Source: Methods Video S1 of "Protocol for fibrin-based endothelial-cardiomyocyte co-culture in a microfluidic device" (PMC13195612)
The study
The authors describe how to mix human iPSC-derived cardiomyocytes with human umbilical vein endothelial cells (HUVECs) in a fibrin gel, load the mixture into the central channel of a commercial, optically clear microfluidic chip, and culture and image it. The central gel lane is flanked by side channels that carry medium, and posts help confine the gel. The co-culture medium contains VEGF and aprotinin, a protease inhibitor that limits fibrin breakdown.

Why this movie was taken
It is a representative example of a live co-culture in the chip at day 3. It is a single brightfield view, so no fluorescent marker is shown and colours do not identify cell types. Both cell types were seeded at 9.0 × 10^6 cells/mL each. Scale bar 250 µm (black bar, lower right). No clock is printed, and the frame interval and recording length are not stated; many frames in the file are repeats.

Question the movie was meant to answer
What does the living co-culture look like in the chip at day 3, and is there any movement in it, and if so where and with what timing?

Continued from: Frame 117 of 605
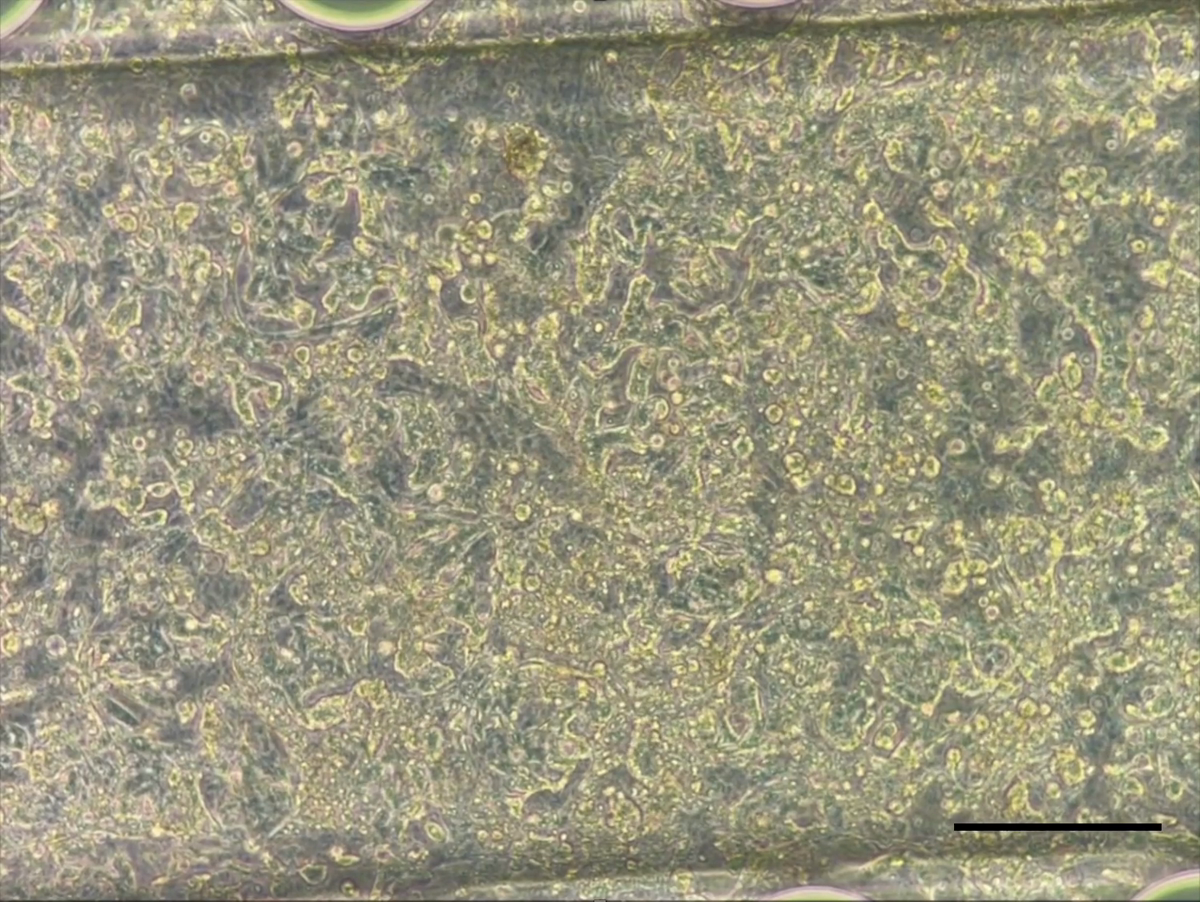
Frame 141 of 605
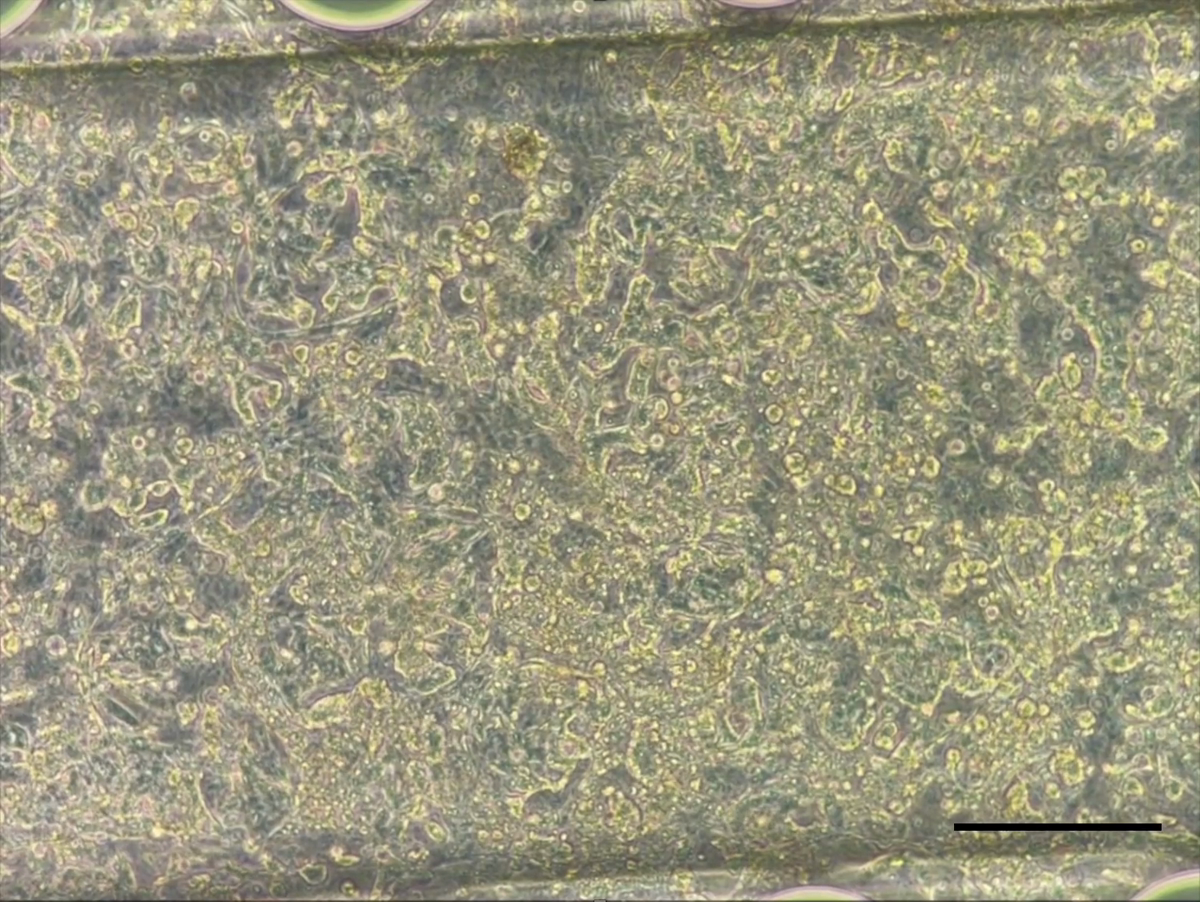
The cells around one small cell-poor gap, in the half of the lane rich in elongated cells, may have moved slightly, making this the first local candidate for cell-generated force. Midway through the interval the gap's border looks redrawn: a rounded edge beside it bulges away by a few micrometres at most, and a thin strand across the gap becomes distinct. The new arrangement then persists. The large round cell and dark patches nearby keep their places, as do the lane walls and the half rich in round cells, so stage drift does not explain it.

If real, a small cardiomyocyte group may be shortening and tugging on fibrin and neighbours, with the matrix absorbing the pull over a short distance. However, the edges also sharpen, so a focus or compression change could produce much of this, and no recoil is seen. One step is neither a beat nor a rhythm; a return and repeat here would support contraction.

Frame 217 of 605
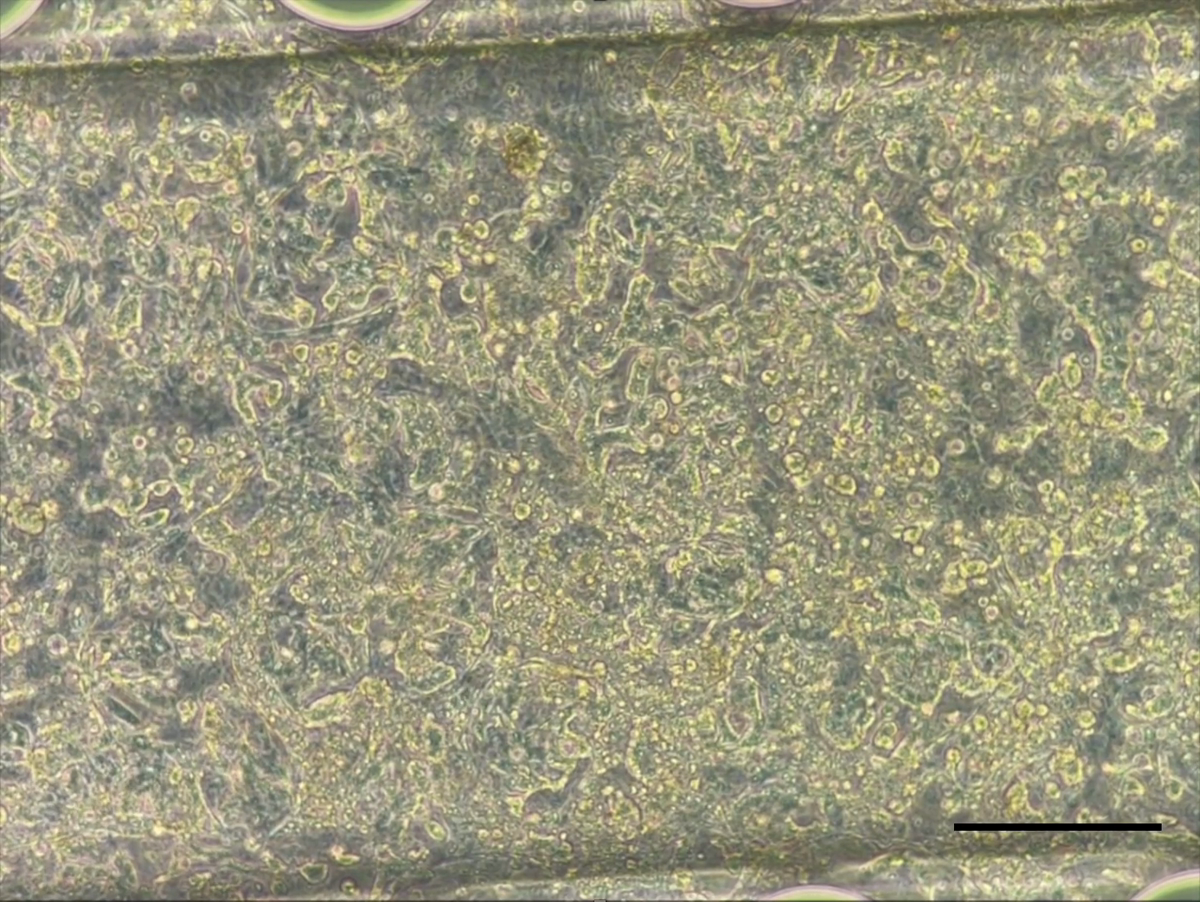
The co-culture shows no clear contraction over this longer interval, and the candidate movement at the small cell-poor gap remains unconfirmed. The two bright-edged cells on its border vary slightly in outline, as does a pale elongated cell body farther across the same half of the lane. These differences follow no consistent direction and show no resolvable pull and recoil. The large round cell near the gap, the half of the lane rich in round cells and the lane walls stay in place.

If cardiomyocytes here are twitching, the force is probably confined to a few cells and damped by fibrin and less contractile neighbours. A focus or compression change explains the variation equally well, so the earlier step is weaker evidence for contraction than it seemed. Brief beats could also fall between the moments compared, so neither a rhythm nor its absence can be established. The preserved gaps and branching shapes show no visible endothelial remodelling.

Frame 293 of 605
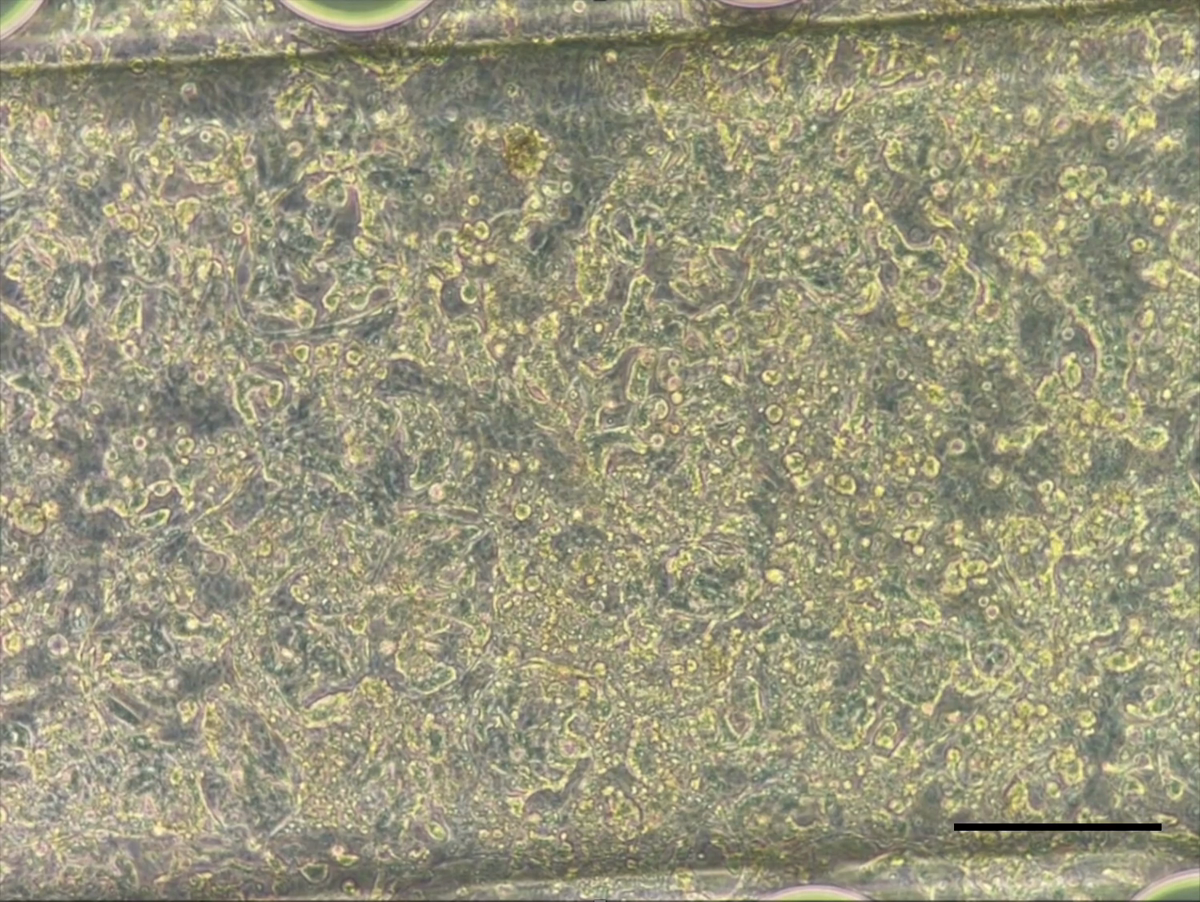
The co-culture still shows no resolvable contraction, and the cells around the small gap in the half rich in elongated cells give no repeat of the earlier candidate pull. The two bright-edged cells on its border keep their outlines and separation, and the elongated cells and round clumps farther along hold their positions. Slight changes in edge contrast, including along the curved rims in the half rich in round cells, occur without shared displacement and fit focus or compression better than shortening.

The lack of any return weakens the earlier step as a beat: a cardiomyocyte twitch must relax as calcium is pumped back into stores, letting the stretched fibrin recoil. A lasting shift would fit a cell edge repositioning or an image change better. Small or brief twitches between the moments compared remain possible, so neither quiescence of the cardiomyocytes nor a rhythm can be concluded.

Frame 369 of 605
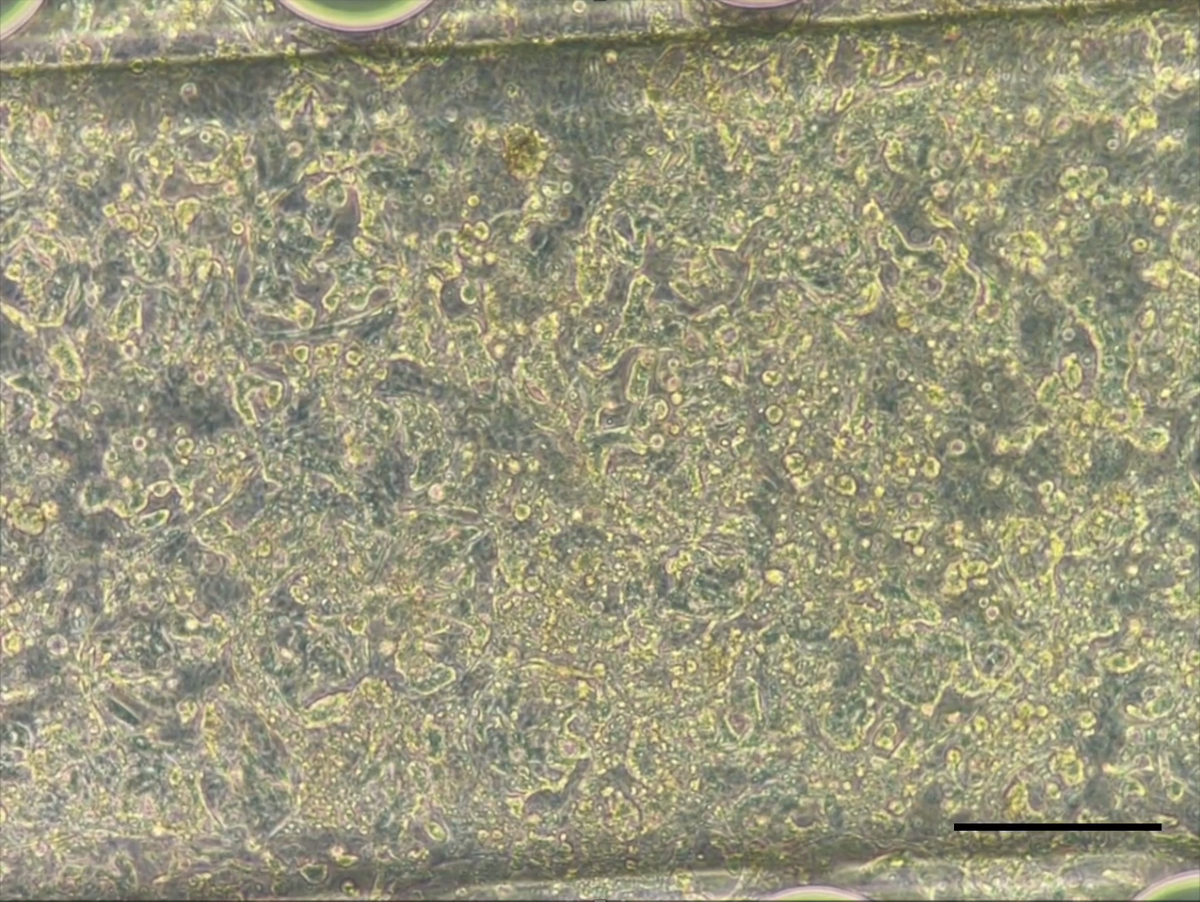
The co-culture still shows no resolvable contraction. In the half of the lane rich in elongated cells, the two bright-edged cells at the small gap vary slightly in outline without a consistent direction. The spindle-shaped structures closer to the lane edge keep their length and spacing from the large round cell beside them. A cardiomyocyte shortening along its long axis should draw in its ends and tug on whatever it adheres to, and neither is seen.

The gap again gives no clear pull and recoil, so the earlier candidate step remains unsupported as a beat. Any force from cardiomyocytes here is probably too small, too brief or too well resisted by fibrin and neighbouring cells to resolve, or the cells are not beating. Repeated frames and the unknown interval still prevent a choice between these or any estimate of rhythm.

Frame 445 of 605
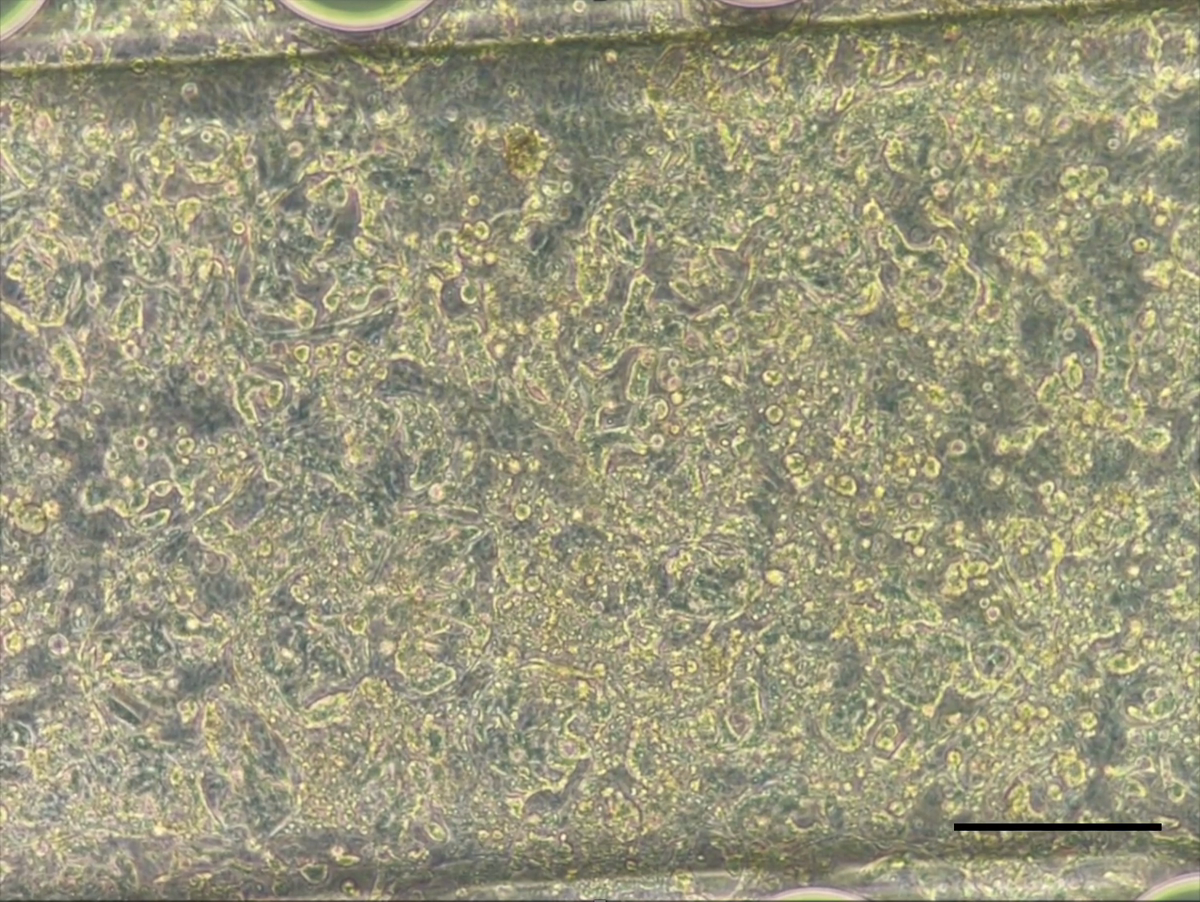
The co-culture shows no resolvable lane-wide contraction, but the small gap in the half rich in elongated cells remains the most plausible site of local cell-generated movement. The two bright-edged cells on its border vary in outline and apparent separation, with the gap looking less open early in the interval and clearer again later. The long strands nearby, the large round cell and the lane walls keep their places, so the whole gel is not shifting.

Reversible changes kept to one spot would fit a few cardiomyocytes twitching while fibrin and less contractile neighbours confine the pull. However, the changes are close to the limit of resolution, and focus or compression could still produce them. The earlier reasoning that a missing recoil weakened contraction was too strong, because widely spaced moments can miss or scramble a brief beat. No beat or rhythm can be confirmed, and stable cell shapes elsewhere show no visible endothelial remodelling.

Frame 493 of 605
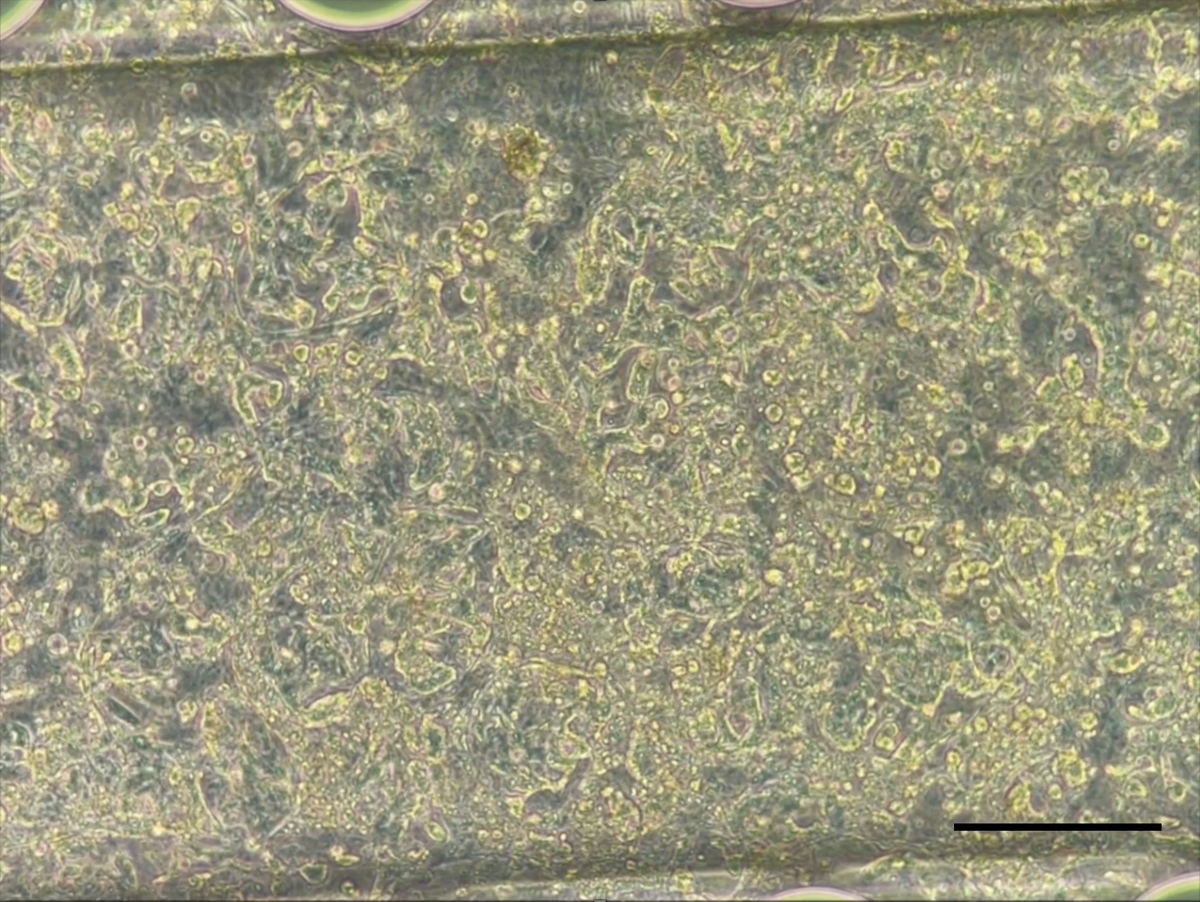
The co-culture remains without resolvable contraction. The slight differences are now greatest in the half rich in round cells, where the branching strand and the rim of the crescent-shaped space change in edge contrast. The strand keeps its bends, the round cells inside the space stay beside its rim, and neighbouring clumps hold their spacing, so there is no sign of a shared pull and recoil.

At the small gap in the other half, the two bright-edged cells end with much the same outlines and separation as at the start. A spontaneously beating cardiomyocyte group should move the same neighbours repeatedly, so faint variation that shifts from one region to another fits focus or compression better. My last note's calling the gap the most plausible site of cell-generated movement therefore still lacks support. Weak or brief twitches could be missed, and no rhythm can be assigned.

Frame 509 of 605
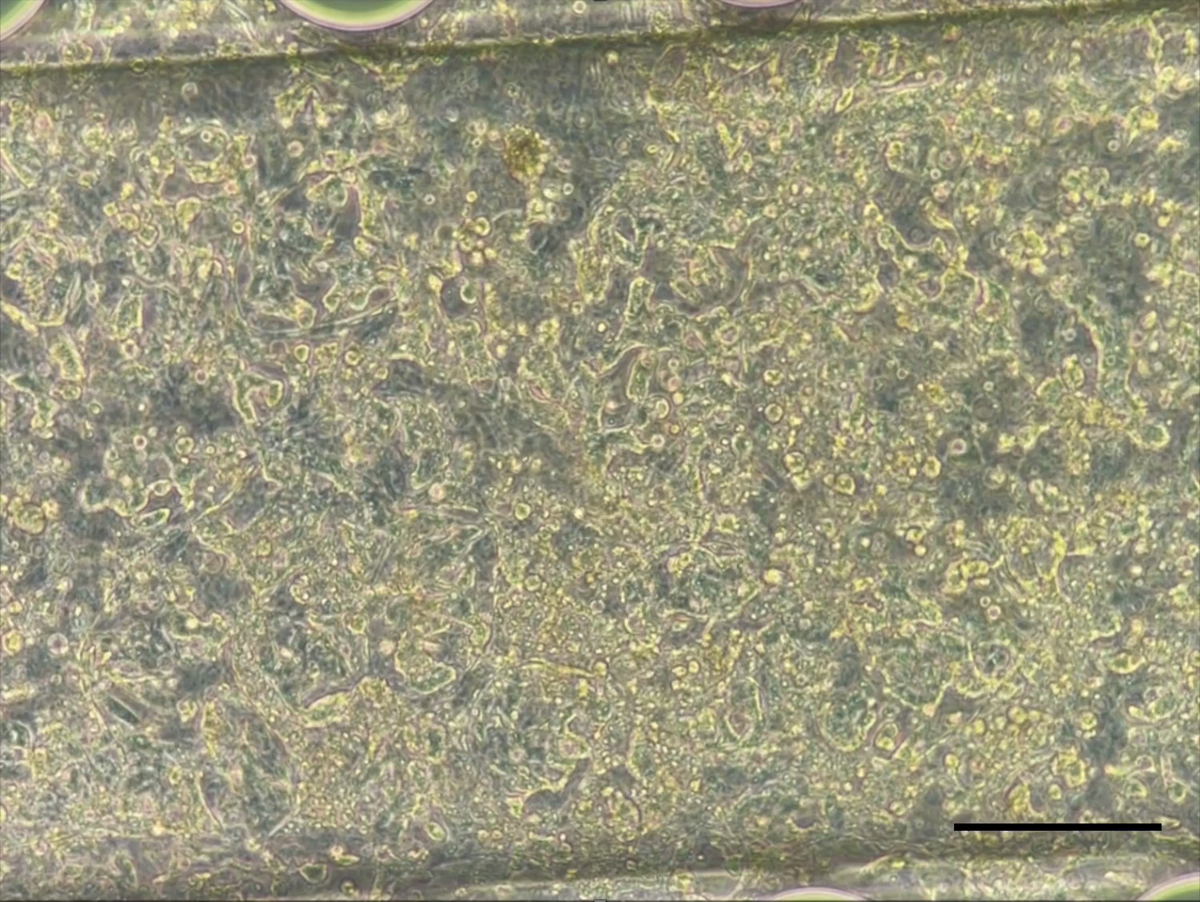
The co-culture shows no resolvable contraction in this interval. In the half of the lane rich in round cells, the branching strand keeps its bends, the crescent-shaped space keeps its width with the same round cells beside its rim, and the neighbouring clumps hold their spacing. Fine cell outlines soften slightly toward the end, but nothing shifts toward a common point, so this fits focus or compression better than shortening.

The intact spacing argues against a strong, coupled cardiomyocyte group pulling on this region at the moments compared. Cardiomyocytes relaxed between beats, or a few twitching too weakly to deform the fibrin and their neighbours, would look the same. No rhythm can be assigned, and the unchanged strand and rim show no visible endothelial remodelling.

